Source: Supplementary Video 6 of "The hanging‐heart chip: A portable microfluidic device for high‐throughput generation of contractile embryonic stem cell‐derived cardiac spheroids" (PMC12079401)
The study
The authors load mouse embryonic stem cells (D3 line) by pipette into a chip whose channel floor has 50 through-holes, each 2 mm in diameter and holding a hanging droplet. Cells settle and aggregate into embryoid bodies, which are kept in differentiation medium without LIF for up to 15 days, with the aim of obtaining heart muscle cells. The authors compare loading densities and other culture methods, and test drugs.

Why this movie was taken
It is one of three recordings comparing loading densities (30,000, 60,000 and 90,000 cells/mL); this one is 60,000 cells/mL. It shows one spheroid in its well in ordinary transmitted light, a single panel. There is no fluorescent marker, so colours do not report any molecule. No drug treatment is mentioned. The methods give a camera rate of 25 frames per second for spheroid videos; the culture day and this file's playback speed are not stated. There is no clock or scale bar.

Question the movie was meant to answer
Does a spheroid grown from this loading density move or change shape during the recording, and if so, where and in what pattern over time?

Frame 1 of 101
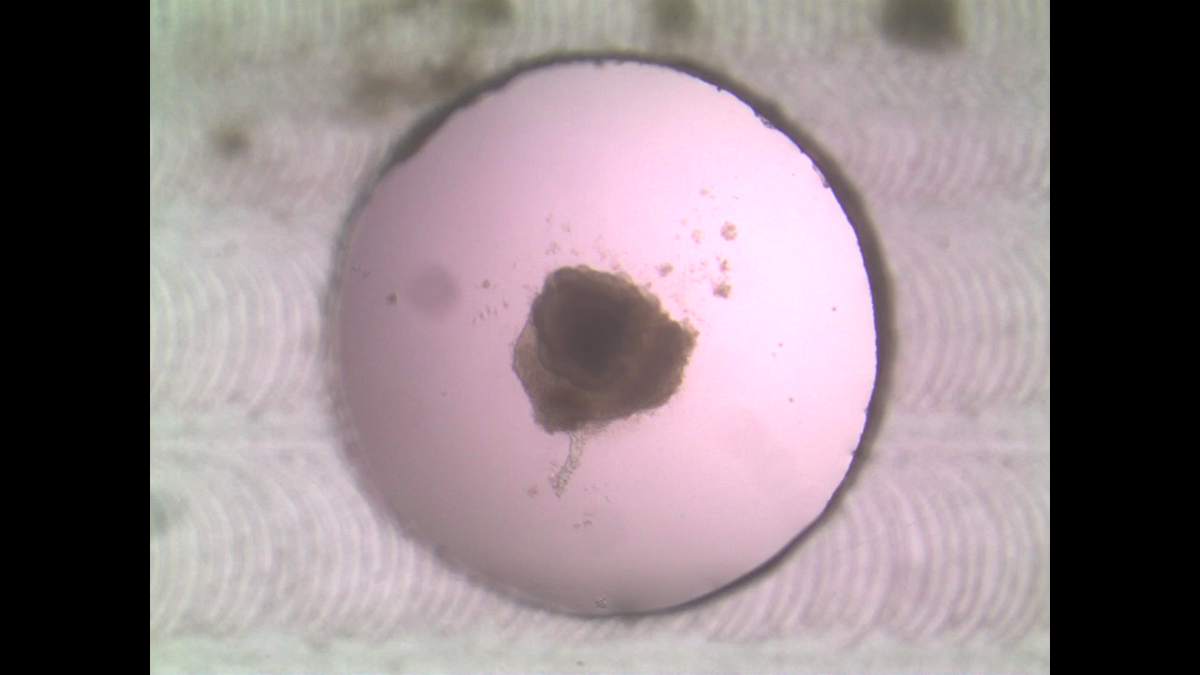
The system is an embryoid body, a ball of mouse embryonic stem cells hanging in a droplet with no surface to grip, so the cells adhere to one another instead, in embryoid bodies largely through E-cadherin. Without LIF they leave pluripotency and form mixed derivatives of the germ layers. In other embryoid body cultures, some mesoderm becomes cardiomyocytes after about a week; their spontaneous calcium cycling drives actomyosin shortening, and gap junctions spread each beat through neighbouring muscle cells. The recording tests whether this body contains such a patch: beating should deform one region repeatedly, whereas droplet drift would carry the whole body along unchanged.

Here the cells have already compacted into a single cohesive tissue, roughly 0.6–0.7 mm across judged against the 2 mm hole. It is not a simple sphere: a rounded, very dark lobe sits within a broader, angular mass, with a thinner translucent margin on one flank, suggesting uneven growth or fused aggregates. The dark centre mainly reflects thickness blocking light; a starved or dying core is possible but not shown. A slender, granular strand of cells trails from the lower edge, and loose clumps nearby are probably shed or never-incorporated cells. One frame cannot reveal contraction or identify cardiomyocytes.

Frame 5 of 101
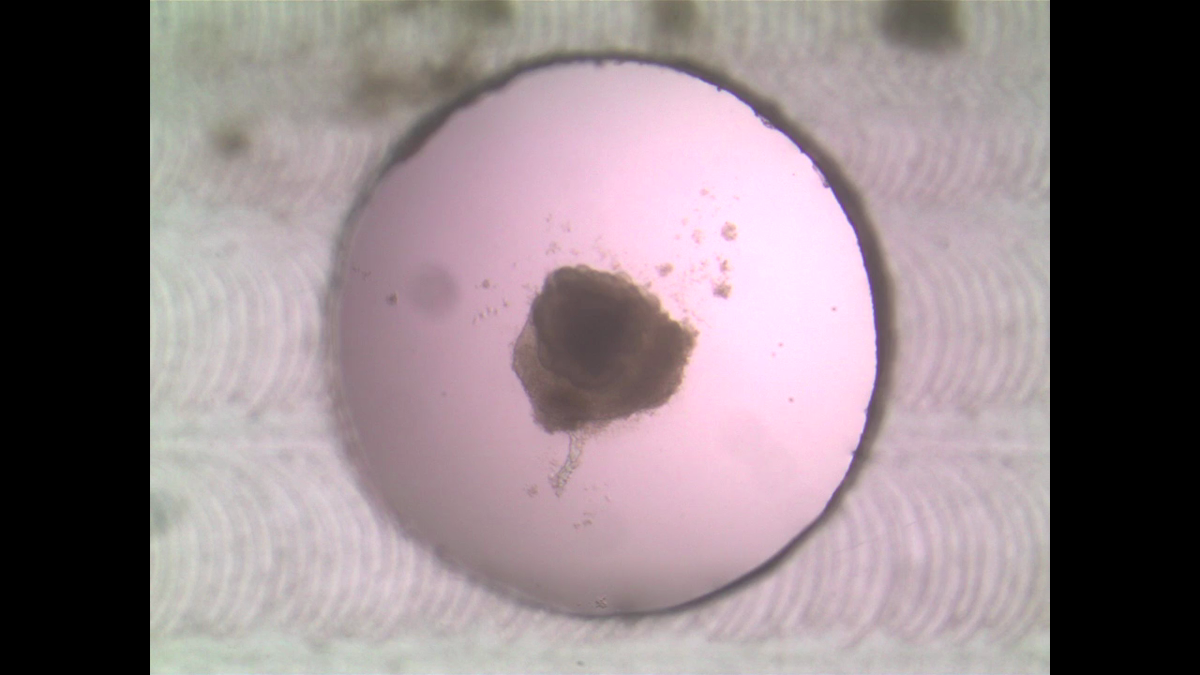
The embryoid body is not completely still: one part of it, the scalloped margin of the dark lobe next to the translucent flank, draws inward by nearly 1 µm by frame 3 and then moves back outward by about 2 µm by frame 5. The hole rim shifts by only about 0.1 µm and the trailing strand's tip by under 1 µm, so the excursion belongs to the lobe and not to vibration of the chip. The angular corner and the loose clumps hold their places.

A patch of muscle shortening inside the lobe would pull the nearest margin inward first, then release it as cytosolic calcium falls and the stretched neighbouring tissue recoils. One small in-and-out movement is only a candidate for that. If the frames were kept at the camera's 25 per second, only about 0.16 s has passed, so whether the movement repeats at the same place is what would separate a beat from a passive wobble.

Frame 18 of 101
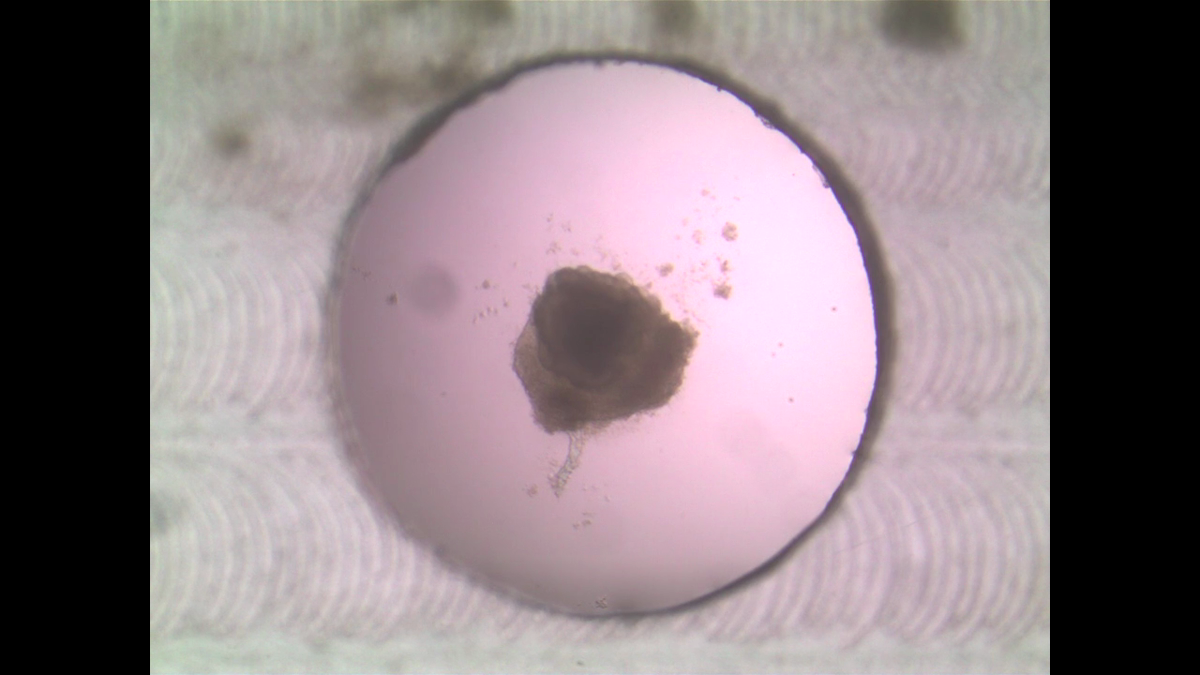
The dark lobe contracts repeatedly. Its scalloped margin beside the translucent flank snaps inward at frame 7, is back out by frame 8, and is drawn in again from about frame 14, reaching its furthest inward position at frame 18. The swing is about 3.5 µm, small against a body of some 650 µm but far larger than the movement of the hole rim.

The deformation is local. The far side of the body by the angular corner moves much less, and the strand's tip does not swing with the margin, so the whole body is not simply rocking in the droplet. Fast shortening and recovery at one fixed place is what a patch of cardiomyocytes would produce: calcium release drives myosin to shorten the patch, and passive neighbours stretch and then recoil. Nothing here labels calcium or sarcomeres, so the cell type is inferred from the motion. Separately, the strand's tip has crept about 2 µm since the start without any recoil, a slow motion distinct from the twitching.

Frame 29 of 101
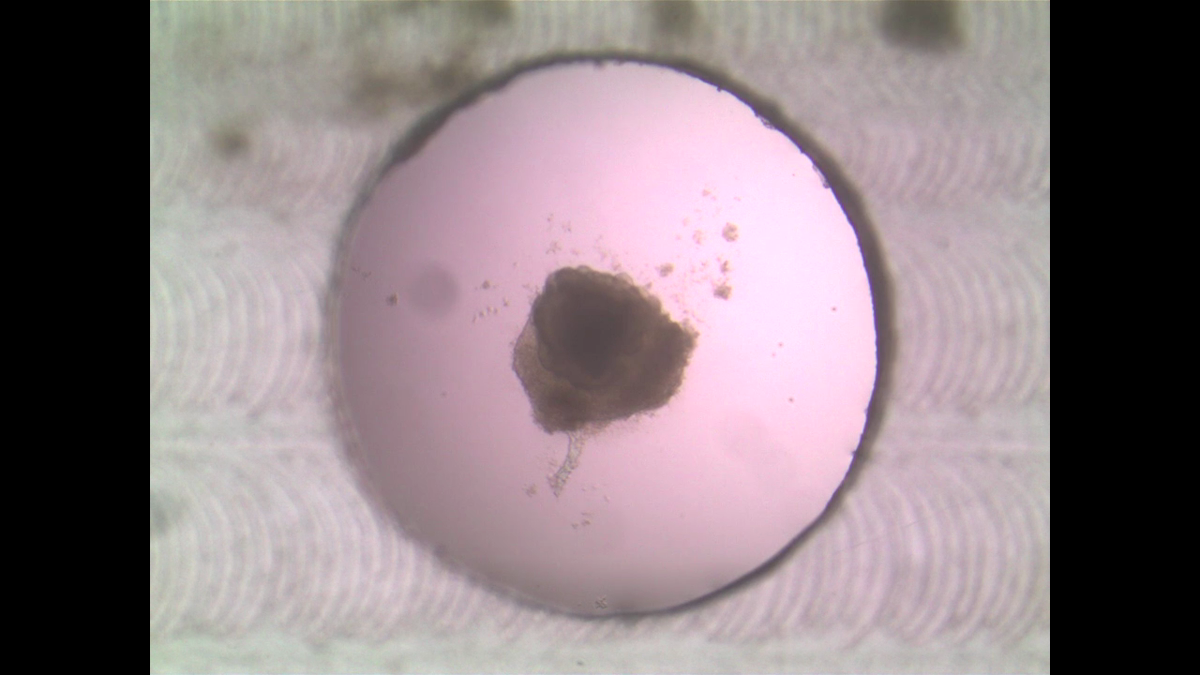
The contractile patch in the dark lobe keeps working, now switching position almost frame by frame. Its scalloped margin is in at frame 18, fully out at 19, in at 20, out at 21, in at 23, out at 24 and 25, and in again by 28 and 29. The swing remains about 3.5 µm, and the same stretch of margin moves each time, which argues for one fixed contractile site and not a random wobble.

The translucent flank beside it is pulled sideways by about half as much, so force reaches neighbouring tissue but fades with distance. The strand stays out of step, as expected of a thread hanging from tissue that is not itself shortening. Meanwhile the body, strand and loose clumps have together begun a slow turn, about 0.4° so far and clockwise as viewed. That turn is steady and has no recoil, so probably gentle flow or settling in the droplet carries it, not muscle.

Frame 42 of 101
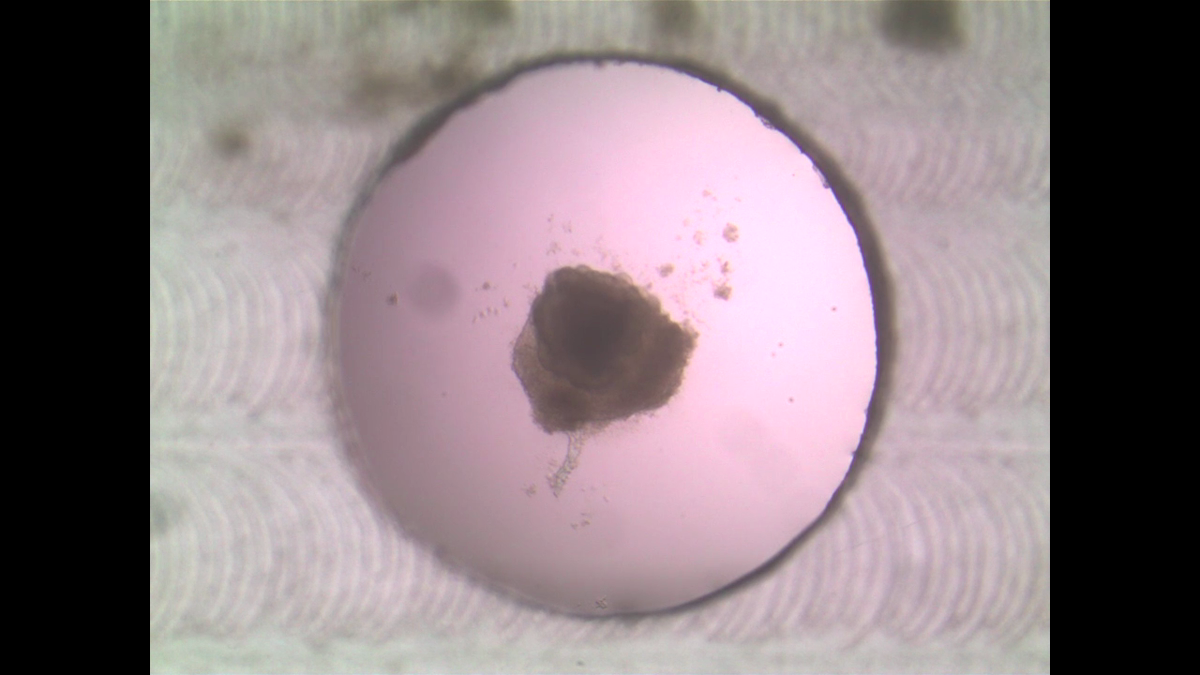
The dark lobe's contractions come in their most even run so far: its scalloped margin is drawn in at about frames 31, 34, 37 and 40 and released between them, ending released at frame 42. The swing stays near 3.5 µm, so successive contractions deform the tissue by a similar amount, as expected if the same cells shorten each time.

One contraction every three frames would be about eight per second if the file kept 25 frames per second. In other mouse embryoid bodies, foci beat at roughly 50 to 70 per minute at room temperature [PMC5744947], and a contraction takes a few tenths of a second. The recording has therefore probably been sped up or thinned, each beat being caught in one or two frames, and I would not convert the spacing into a heart rate. The slow turning of body, strand and clumps continues, now about 0.6°, with no recoil.

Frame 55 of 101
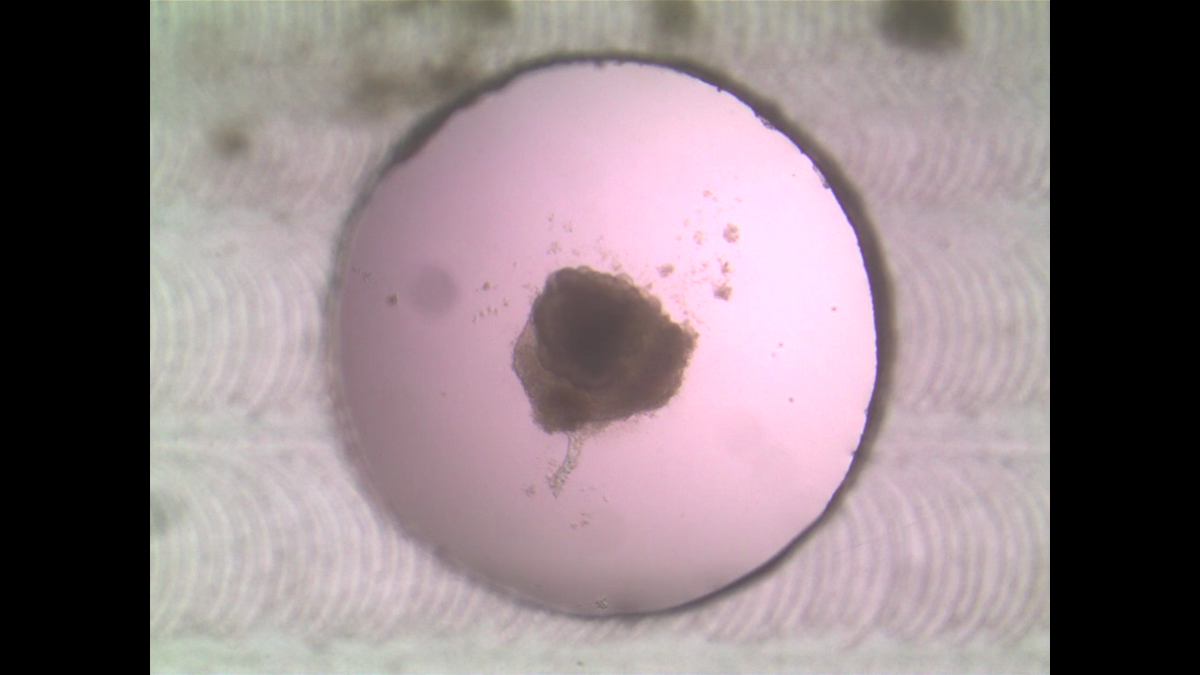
The dark lobe changes its pattern. After resting outward at frames 42 and 43, its scalloped margin comes partly in from frame 45, slips back by 48, then jumps inward at 49 and stays mostly drawn in through frame 55, easing partway at 53. The shift is about 4 µm, and the margin next to the translucent flank is again the part that moves most.

A held position has two readings. The muscle could be staying shortened for longer, through fused beats or slow calcium removal. Or, if frames were dropped when the file was made, a regular beat could be caught near the same phase several times running and only look sustained. The frames cannot tell these apart, so I read this as a real change of position but not as proof of a changed rhythm. The strand's tip has now crept about 9 µm with the slow turning of the whole body.

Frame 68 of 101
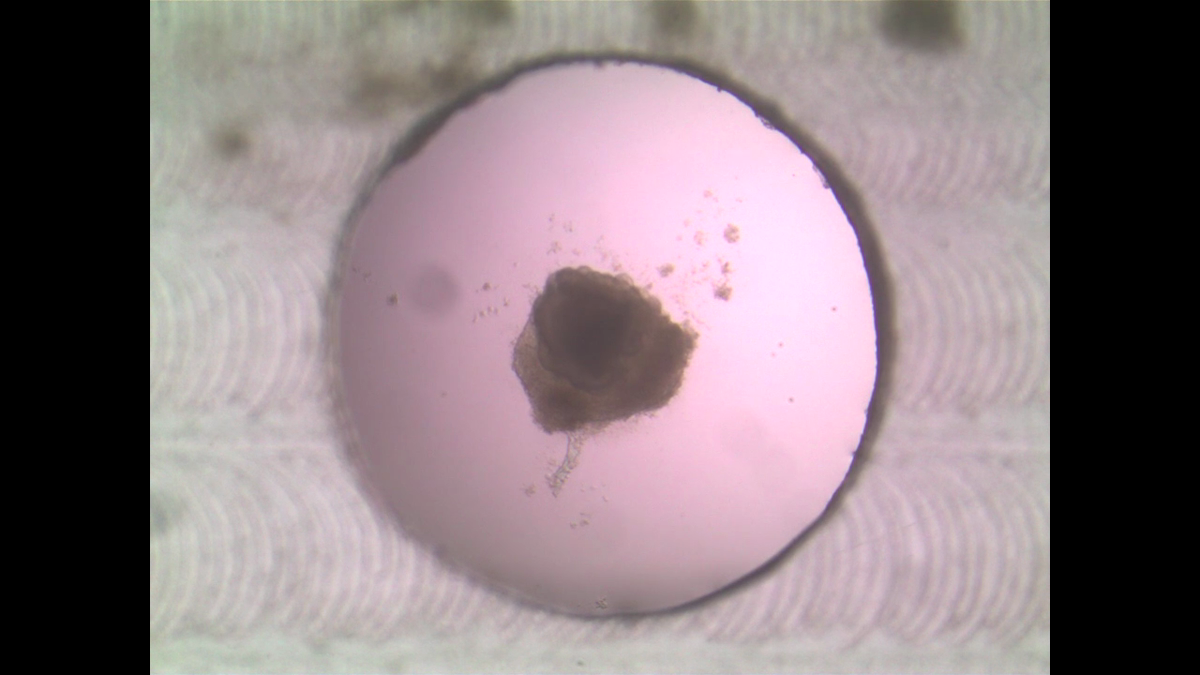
The dark lobe now rests and then contracts again. Its scalloped margin lets go at frame 56 and settles outward through frames 59 to 61, jumps in by more than 3 µm at 62 and holds to 64, releases at 65 and 66, then draws in once more at 67 and 68. Short plateaus in both positions replace the earlier quick alternation.

When the margin is in, the body's outline encloses slightly less area, about 0.3%, and the lobe's interior moves about half as far as its edge. Displacement that fades from one margin across the tissue means the lobe is being compressed, which a body merely swaying in its droplet would not show. The opposite side near the angular corner moves slightly outward, probably pushed by tissue displaced from the shortening lobe. The irregular pauses could be an unsteady pacemaker, common in immature cardiac tissue, or uneven sampling of a steadier one.

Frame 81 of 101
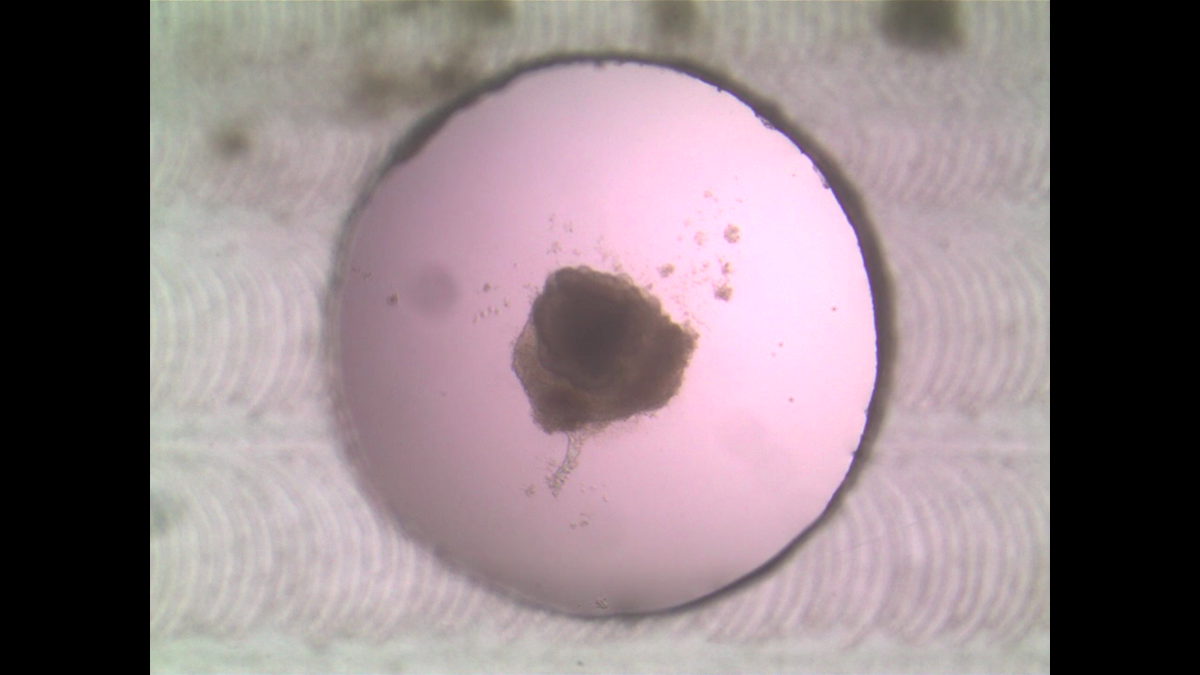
The dark lobe goes on contracting: its scalloped margin releases at frame 70, draws in at 71, rests outward from 72 to 74, and pulls in strongly at 75 and 76, staying mostly inward, with some easing, until it is partly released at 81. The full swing is about 4 µm, as large as at any earlier stage, so the patch shows no sign of weakening within this recording.

The contractile force still reaches mainly the lobe and its adjoining translucent flank. The strand keeps its slow creep and does not swing in step, so the tissue at its base is carried little by the beat. Much of the body may therefore be passive, non-muscle tissue around one contractile region, as in other embryoid bodies where heart muscle forms discrete beating areas. The slow turning of body and clumps together has reached about 1°, and its steadiness still sets it apart from the beating.

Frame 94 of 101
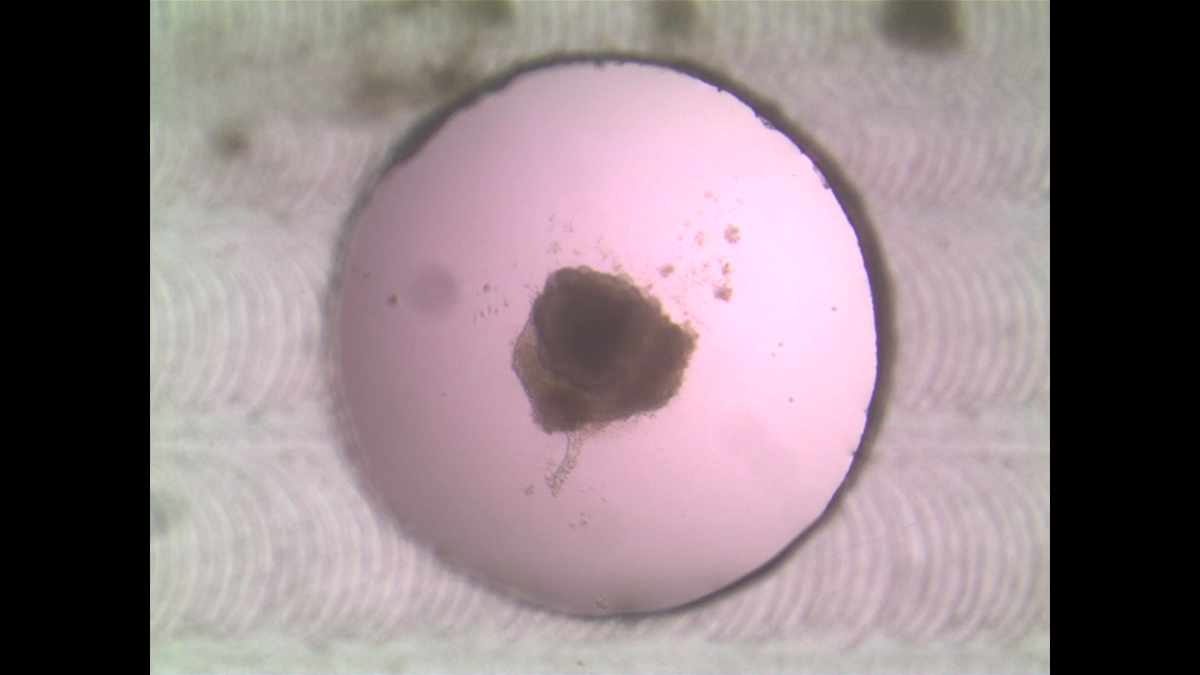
The dark lobe keeps beating, now spending more time drawn in. Its scalloped margin is inward at frames 83 to 85, flicks out at 86, returns at 87, pulls in again at 90, flicks out at 91, and is back in at 92 and 93 before easing at 94. The outward positions last a single frame each, with a swing of about 3.5 µm.

Shorter rests would fit a faster pacemaker or slower relaxation, but the slow turning of the body also shifts the margin's average position and the sampling may be too coarse, so I would not claim a change of rate. The repeated return of the same margin remains the firm finding. A calcium-sensitive dye filmed at a known frame rate would show whether each inward movement follows a calcium rise, and cardiac troponin staining would show whether the moving lobe holds the cardiomyocytes.

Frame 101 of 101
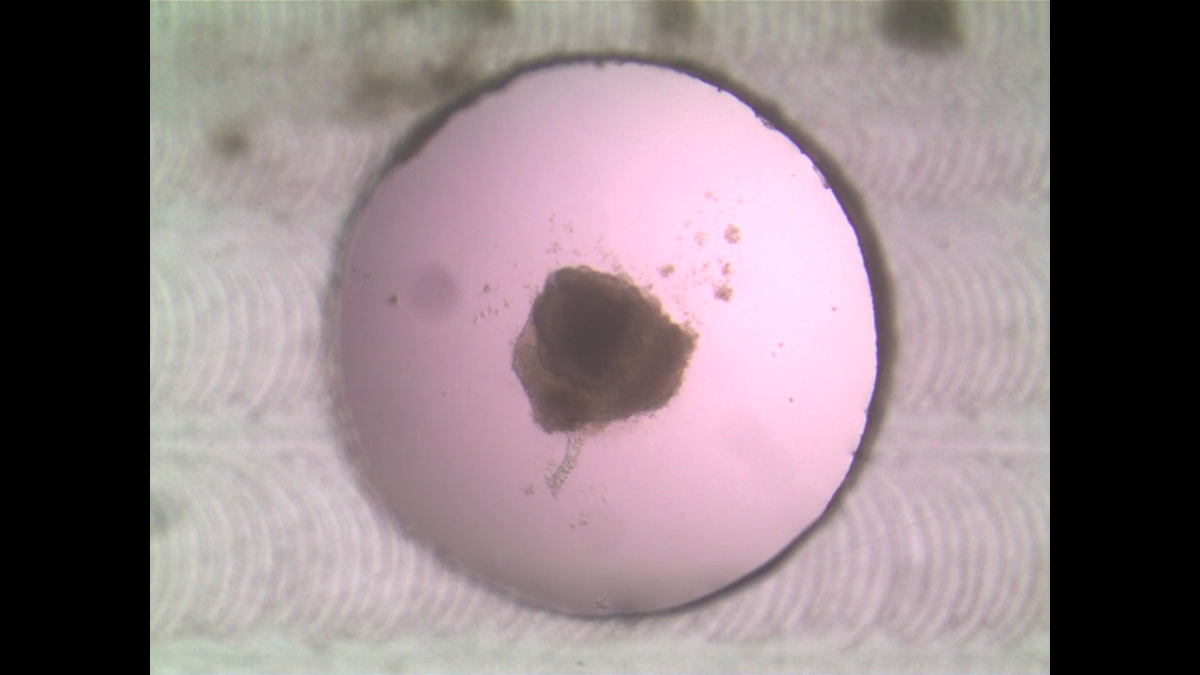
The embryoid body ends the recording still contracting. The dark lobe's scalloped margin stays outward from frames 95 to 99, one of its longer rests, then snaps inward by about 2 µm at frame 100 and releases at 101. Over the whole recording it has been drawn in about twenty times, always along the stretch beside the translucent flank, by about 2.5 µm on average and up to about 4 µm.

The pattern is repeated and local, but its spacing is uneven: runs about three frames apart alternate with longer holds and rests, and no single period stands out. An irregular pacemaker or a beat sampled too sparsely would both give that. The strand's tip finishes about 13 µm from its start and the clumps beside the angular corner about 10 µm, having turned with the body by roughly 1°. Cardiomyocytes are the most likely source of the fast movement, though their identity rests on the motion alone.

